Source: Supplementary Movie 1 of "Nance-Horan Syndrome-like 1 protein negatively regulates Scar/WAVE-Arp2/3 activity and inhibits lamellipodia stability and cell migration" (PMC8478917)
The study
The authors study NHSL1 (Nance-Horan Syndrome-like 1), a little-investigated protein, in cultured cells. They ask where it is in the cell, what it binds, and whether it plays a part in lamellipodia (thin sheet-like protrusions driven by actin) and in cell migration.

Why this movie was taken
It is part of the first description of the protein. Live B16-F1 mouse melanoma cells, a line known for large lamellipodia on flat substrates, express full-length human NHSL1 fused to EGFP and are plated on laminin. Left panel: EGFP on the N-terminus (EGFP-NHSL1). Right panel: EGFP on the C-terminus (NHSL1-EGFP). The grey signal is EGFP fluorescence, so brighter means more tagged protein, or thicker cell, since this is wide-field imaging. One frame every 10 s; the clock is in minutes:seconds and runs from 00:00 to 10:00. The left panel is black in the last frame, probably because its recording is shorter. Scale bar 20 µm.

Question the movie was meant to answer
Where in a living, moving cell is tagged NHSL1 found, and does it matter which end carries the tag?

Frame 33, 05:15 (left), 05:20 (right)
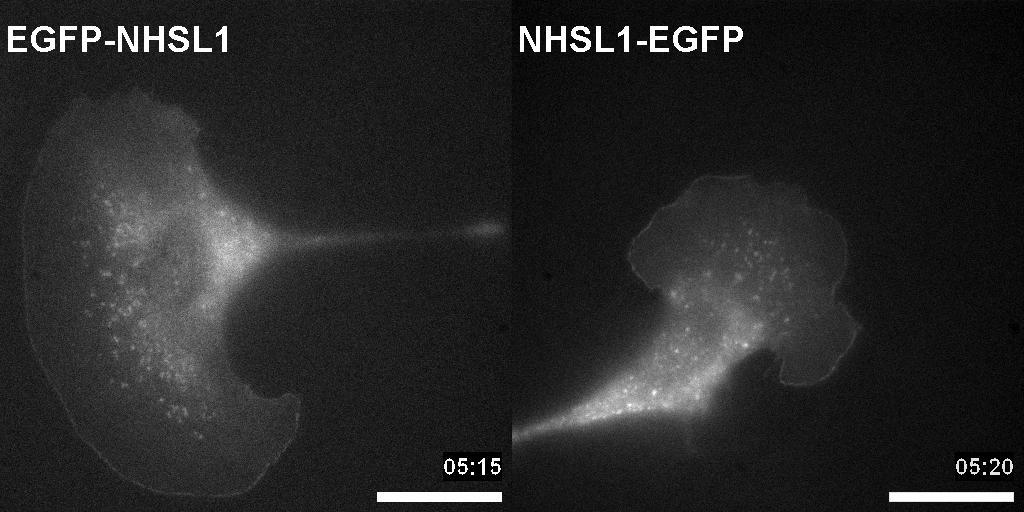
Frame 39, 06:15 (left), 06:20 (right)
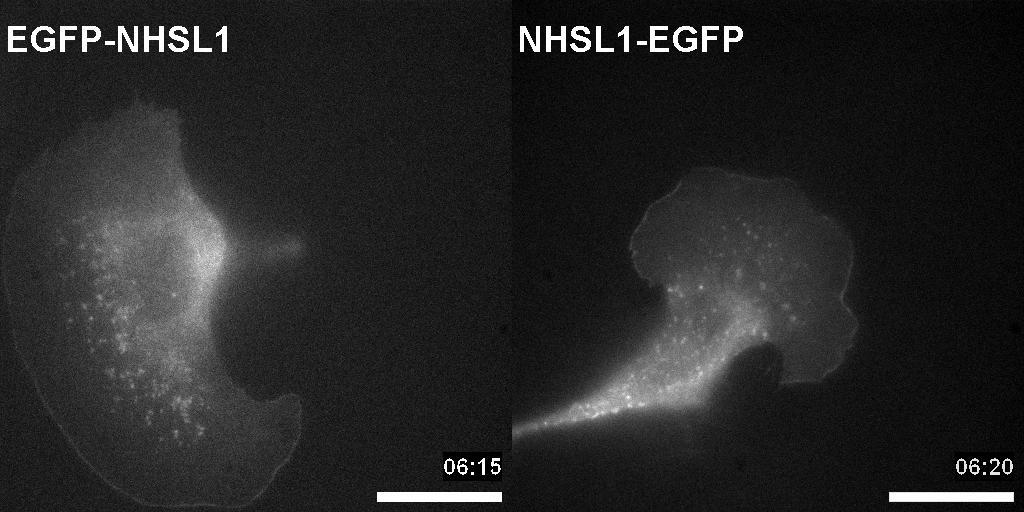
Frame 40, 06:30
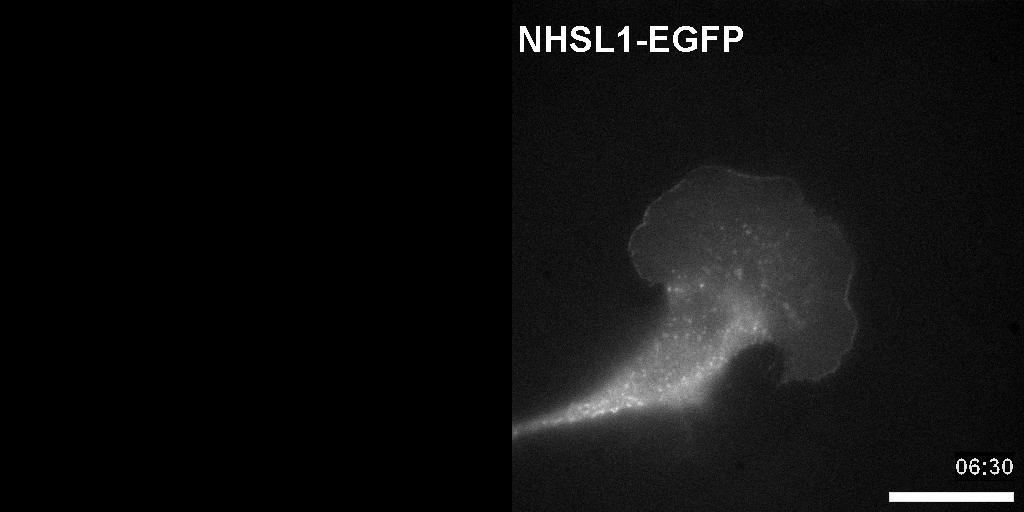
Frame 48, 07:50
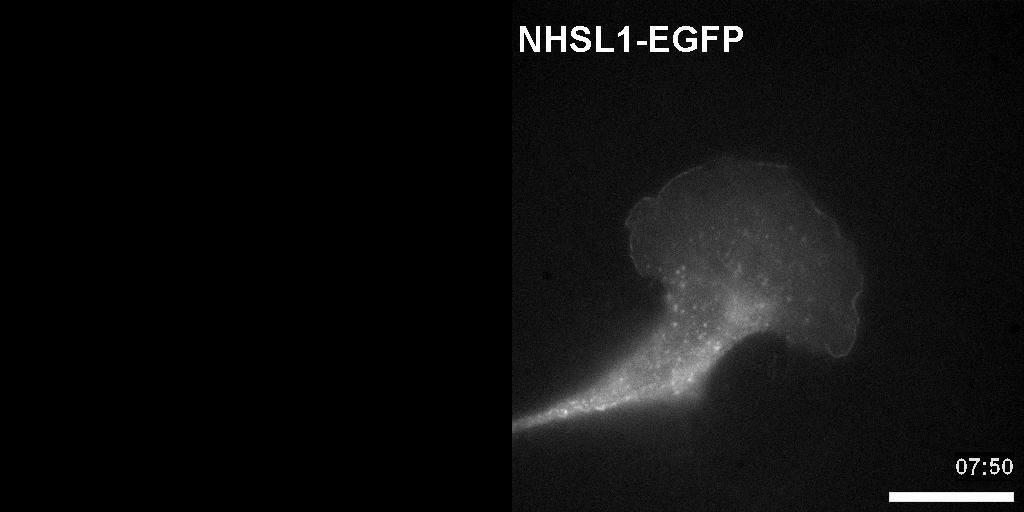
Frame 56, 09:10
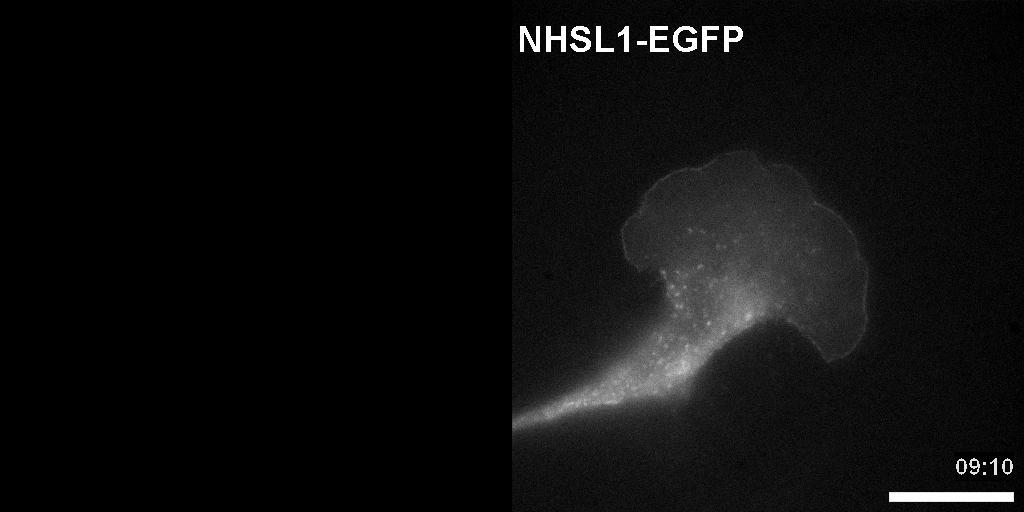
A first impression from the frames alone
The NHSL1 edge line survives stalling but fades where an edge withdraws, and can reappear afterwards. Frames show: the fine NHSL1 line stays on advancing and stalled edges. It is no longer distinct on the collapsing upper wing of the first cell. It is lost from the lower margin of the second fan as that margin draws in, then is visible again along the trailing margin by about 09:10. Established: Scar/WAVE regulators typically sit on lamellipodial edges and leave on retraction. Inference: NHSL1 may report whether the edge machinery is engaged rather than edge speed. If its loss precedes withdrawal, it could help trigger the switch; if it follows, it is a readout. The 10 s interval and wide-field blur leave the order open, and a thickening or lifting rim would also hide the line.

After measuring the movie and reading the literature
NHSL1 leaves cell edges as they retract
In all seven filmed cells measured, the protein NHSL1 forms a thin line on advancing cell edges that is weaker or gone where the edge pulls back, and in one well-sampled cell it returns when the edge pushes out again.

What could not be tested comes first: no membrane marker was imaged, Rac was not manipulated in these movies, and frames are 5-10 s apart. The cause of the behaviour is therefore open.

A migrating melanoma cell pushes out a thin actin sheet, and NHSL1 draws a fine line along its rim. The first reader saw this line survive on stalled rims, disappear on withdrawing ones, and return. I measured line strength and edge speed together.

The loss is real. The left cell's upper wing slows, stops and collapses; its line falls from 0.52 of the sheet's brightness to 0.36 when stalled and to nothing when collapsing, while the front of the same cell keeps about 0.5. The right fan's lower margin loses the line while drawing in and regains it, stretch by stretch, as each begins to move outward again. Across seven cells the line is weaker on retracting than on advancing edge in 7 of 7, and it falls at 48 of 58 wild-type switches into retraction.

Two parts of the reader's claim need narrowing. Stalled edges keep about half the line, in 5 of 7 cells. Recovery is shown in the right fan (20 of 29 re-advances), but the other wild-type cells give 5 of 10, no better than chance.

Ordinary artefacts do not explain the loss. Free mScarlet and EGFP lack the gradient, simulated edges with a constant line show no loss, and the order holds early, middle and late.

Abi1, Nap1 and Lpd, one cell each, fade on the same retracting stretches, and the Scar/WAVE-binding mutant's weak line falls too, although one stricter check was ambiguous. NHSL1 therefore looks like a member of the protrusion machinery that shares its state. That is an inference, and an ordinary one.

Does NHSL1 change before the edge does? A referee predicted that its arrival would foretell retraction; the authors replied that it localised only to protruding lamellipodia and deferred the test. In the right fan the line trails speed by about 3 s, and simulation shows that a one-frame lead would have been detected. But in 16 of 22 events in the other four wild-type cells the line was slightly lower already 20-30 s before the switch. The order is settled, at this resolution, for one cell only.

Figures 1, 4, 10 and Supplementary Figure 1 show stills or edge maps, never NHSL1 against edge speed. The core loss is in the review file; its measurement, the stalled state and the timing are what I add. Next: 1-2 s TIRF with a membrane marker in many cells.

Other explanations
1. Thickening, ruffling or defocus hides the rim (about 10%). For: wide-field, no membrane marker. Against: mScarlet and EGFP lack the gradient; the neighbouring front stays sharp in the same frames. mScarlet does dip on its 46 retracting points (-0.13 vs -0.07), smaller than NHSL1 in the same cell (-0.14 vs 0.13).
2. Jagged edge or tracing error (about 3%). Against: constant-line simulation 0.44 vs 0.45; best-of-four window shift still gives 0.03 vs 0.36 in the right fan. This stricter check leaves the left cell with a weak line on retraction (0.155 vs 0.53) and makes the mutant non-monotonic (-0.02 / 0.08 / 0.04).
3. Bleaching (under 3%). The order holds early, middle and late in the right fan, and the line returns late.
4. Pure on/off state independent of speed, the first reader's inference (about 25%). For: strong line on slowly re-advancing margin; little gain above 1.5 px/frame. Against: the stalled value is intermediate in 5 of 7 cells, though averaging on and off stretches would also look intermediate.
5. NHSL1 loss precedes and helps trigger withdrawal (about 15%). For: 16 of 22 early falls outside the right fan. Against: 7 of 36 in the best-sampled cell; no lead of one frame there.

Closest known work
Nearest: PMC8478917 (source, opened): same cells and movies; states 'protruding' edges in the text and 'only' protruding in the review file. New here: the measured loss in 7 of 7 cells, the half-strength stalled edge (5 of 7), recovery and timing in one cell.

PMC11871229 (opened, passages): zebrafish Nhsl1b stays at the lamellipodium edge while it extends (kymograph). Same for advance; no retraction found in the passages read.

PMC10272187 (opened, passages): GFP-NHSL1 at the B16-F1 lamellipodial edge, FRAP, WAVE Shell Complex. Same place; no analysis against edge velocity found.

PMC2229861 (mDia2) and PMC4589964 (Abi-3): opened by keyword, no comparable result.

That Abi, Scar/WAVE and VASP-family proteins mark protruding and not retracting edges is established knowledge from memory; my searches did not return a paper to document it.

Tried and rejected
Thresholding failed on haze; first tracker failed on the left cell, replaced in a check. Lag values in a check were outlier-driven for Abi1, so the metric was clipped. Half-fall lag per event was too noisy; for the Nap1 cell it gave Nap1 falling 0.74 frame before velocity (-1.71 to -0.24, 3 events), which goes against 'no lead' for a partner. The Lpd line showed no relation before clipping (r 0.04; 0.34 after). Fragment 2 tracing failed. Generalised recovery and generalised timing claims were dropped after the event counts of a check.

